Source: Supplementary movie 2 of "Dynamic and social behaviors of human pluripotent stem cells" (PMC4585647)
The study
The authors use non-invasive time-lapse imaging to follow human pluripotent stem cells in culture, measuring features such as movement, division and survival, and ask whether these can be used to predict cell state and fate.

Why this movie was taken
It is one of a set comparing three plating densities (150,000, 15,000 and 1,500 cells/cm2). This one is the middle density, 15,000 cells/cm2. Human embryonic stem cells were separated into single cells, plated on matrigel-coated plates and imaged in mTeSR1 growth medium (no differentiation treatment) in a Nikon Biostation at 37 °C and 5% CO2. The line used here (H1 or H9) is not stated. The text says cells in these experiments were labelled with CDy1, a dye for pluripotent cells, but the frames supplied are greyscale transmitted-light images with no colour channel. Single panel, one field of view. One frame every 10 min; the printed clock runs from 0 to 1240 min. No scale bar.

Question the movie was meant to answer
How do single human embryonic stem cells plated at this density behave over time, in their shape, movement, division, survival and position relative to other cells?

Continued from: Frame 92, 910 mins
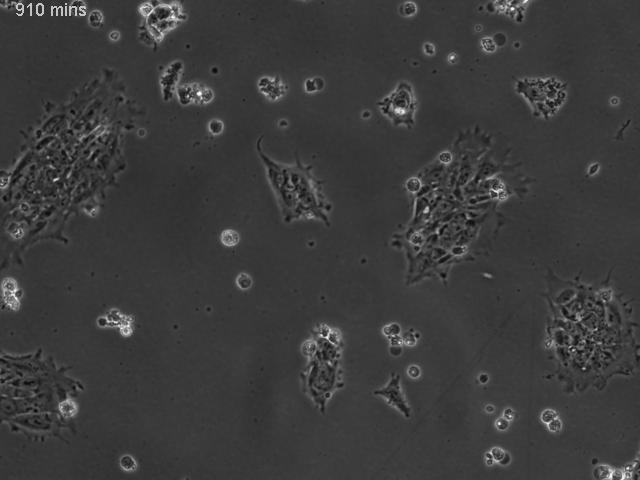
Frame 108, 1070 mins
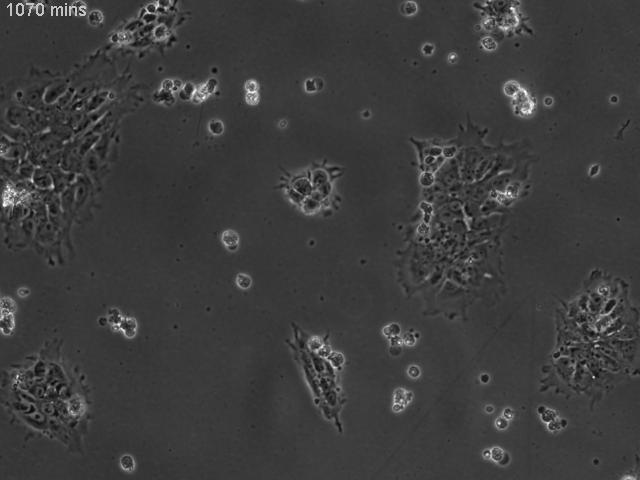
The large groups are now growing mainly by capturing neighbours, then flattening them. The blebbed cluster above-left of the right-of-centre group rounds up with short spikes by 990 min, contacts the group's rounded edge cells by 1020, is pulled in by 1040 and forms a flattened corner by 1070. The sequence suggests protrusion, then probably cadherin adhesion and actomyosin hauling, before the recruits respread. That group also widens into a thinner sheet with a broad lower fringe, although a narrow bright seam lies between some of its cells from about 1040, perhaps a slit or a border under tension. The top-left clump likewise flattens and stretches down to meet the large left group's fringe by 1070.

Smaller units fare less well. The upper-right cluster contracts into bright, rounded cells from about 950–960, the small spread cell at lower centre blebs and balls up by 1070, and the central group loses its tail, stretches sideways, then compacts. The lower-central group instead stays extended as a tapered spindle. This strengthens the link between group size and stable spreading, though death of the rounded cells is not shown.

Small units can still divide: in the chain right of the large left group, one cell is a smooth bright sphere from 930 to 950, two touching round cells at 960 and a blebbed clump by 970, most likely cytokinesis.

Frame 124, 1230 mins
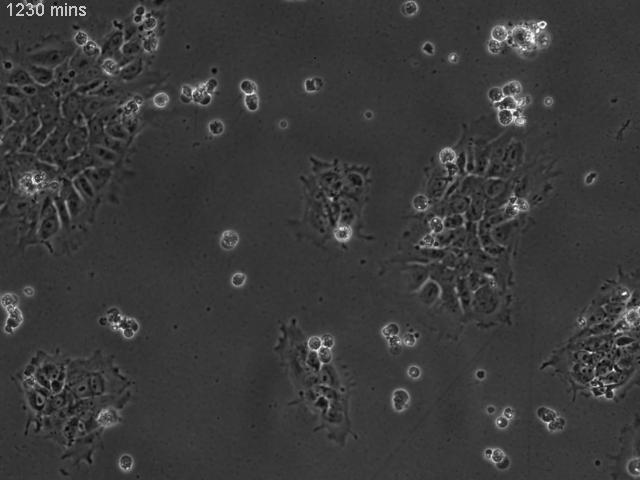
The larger groups end the interval as broader, thinner sheets, so stable spreading now dominates within them. In the right-of-centre group, the bright seam fades by about 1120 min, and curved cell borders then become clearer. Renewed adhesion probably lets cells flatten, though some bright borders may be narrow gaps still under tension. The top-left clump becomes continuous with the large left group.

The central group shows a sharper transition: one cell blebs violently and moves to the edge by 1120, then its neighbours spread from 1150 onward while it stays round. Shedding a contractile cell may release the rest, but the order alone cannot prove this.

Recruitment remains imperfect. A chain cell stretches to touch the left group by 1100 and leaves the chain for its margin by about 1150, but a cell there, probably the same one, contracts from 1170. It is a round body still touching the margin at 1200–1210, then stands free by 1220–1230, so adhesion gained by spreading was partly lost again. The recruited corner of the right-of-centre group flattens, but a cell there blebs at 1180 and is round by 1230. The upper-right cluster loses its last spikes and becomes rounded cells, reinforcing the divide between sheets and small units.

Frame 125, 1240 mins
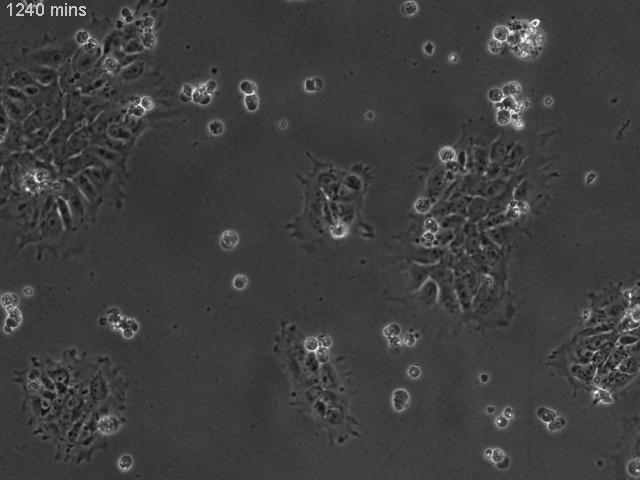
The large left group regains a cell it had just let go: the round cell standing just off its margin, probably the one that left the chain, moves back against the margin's blebbed cells by 1240 min. Nearby loose cells barely move, so fluid flow is unlikely; a thin remaining link or process pulled in by actomyosin would fit, and the fine extensions at this edge are candidates. Rounding therefore loosens a cell's hold without ending its association with the group, although this cell has not respread.

The bottom-left group draws in its lower tail and becomes a rounder, continuous sheet with short spikes all round, suggesting that contractile tension is shared across its junctions while the rim keeps protruding. Contraction stays local elsewhere: the lower-right group has a bright, irregular cell at its lower edge, and the upper-right cluster turns more frothy, viability unknown.

The movie therefore ends with spread, cohesive groups, built largely by encounter and capture with occasional divisions, among single and clustered round cells that did not respread.

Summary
Human embryonic stem cells need matrix adhesion and neighbours. Dissociation is known to over-activate Rho/ROCK-driven contraction, and this movie fits a contest between that contraction and spreading, although no molecule is visible. At 0 min the cells are mostly singles, pairs and small groups. They spread and touch, with flattened area greatest at 20–30 min, then retract and bleb, most steeply between 40 and 50 min. Some recover from about 120 min and many from 160 min, while small units keep switching between states.

From 190 to 490 min, cells and clusters reach out, capture one another and fuse, though some joins break. By 680–720 min one real gap opens at the margin of the left group, and cells in the central group draw in behind sharp bright borders. At 730 min most loose round cells vanish at once and covered area halves, probably through fluid flow, while flat groups stay anchored. The groups smooth over by about 860 min, and further captures enlarge them. At 1240 min a few broad, cohesive sheets remain among round cells that have not respread. Divisions contribute throughout.

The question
The movie answers this partly. Shape, movement and position are clear: cells switch reversibly between spread and blebbed forms, usually move short distances, and gather mainly by encounter and capture (0, 170, 490 and 1240 min). The largest final groups arise near clumps already present at 0 min, so they are not purely built from singles. At least ten likely divisions, a smooth sphere becoming a furrowed or paired body, appear between 10 and 960 min, most clearly at 20, 610 and 880 min; daughters often bleb within 10–20 min. Survival remains unclear: blebbing and rounding are not proof of death, a probable lysis occurs at 220–230 min, and the loss at 730 min removes cells whose fate is unknown. Pluripotency cannot be judged here.

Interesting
First, blebbing spreads through the field within about 20 min, suggesting a shared trigger of contractility, such as a medium change or inhibitor loss. The companion high- and low-density movies show no such collapse in their first hours, so it is not simply a fixed time after filming begins, although the low-density field holds few cells. In the high-density movie, loose cells vanish in one step at 1070 min and the network contracts into clumps over the next hour, so fluid exchange may sometimes precede contraction; here the step at 730 min did not. Freshly plated human embryonic stem cells usually show reversible, myosin-dependent blebbing before they attach (PMC6414319); here many spread first. Logged fluid exchanges, a myosin activity reporter and timed ROCK inhibition would test the cause.

Second, larger groups often stay spread while small units collapse repeatedly, as if shared junctions buffer tension. Rho–ROCK–myosin signalling also maintains contacts between embryonic stem cells (PMC2500174), so the same force may hold groups together. I am moderately confident, but better-attached cells may simply form larger groups, and some large clusters bleb. Plating defined cell numbers on micropatterned matrix, with or without E-cadherin blocking, would separate these explanations.

Third, spread groups loosen around 680–720 min and smooth over by about 860 min. Colonies may pass through a mechanically weak stage before junctions mature. Only the left group's notch is clearly bare substrate; in the central group, the sharply bordered shapes are darker than bare substrate and are thickened cells. The mechanism is uncertain. E-cadherin imaging with traction-force microscopy, without medium exchange, would test this.

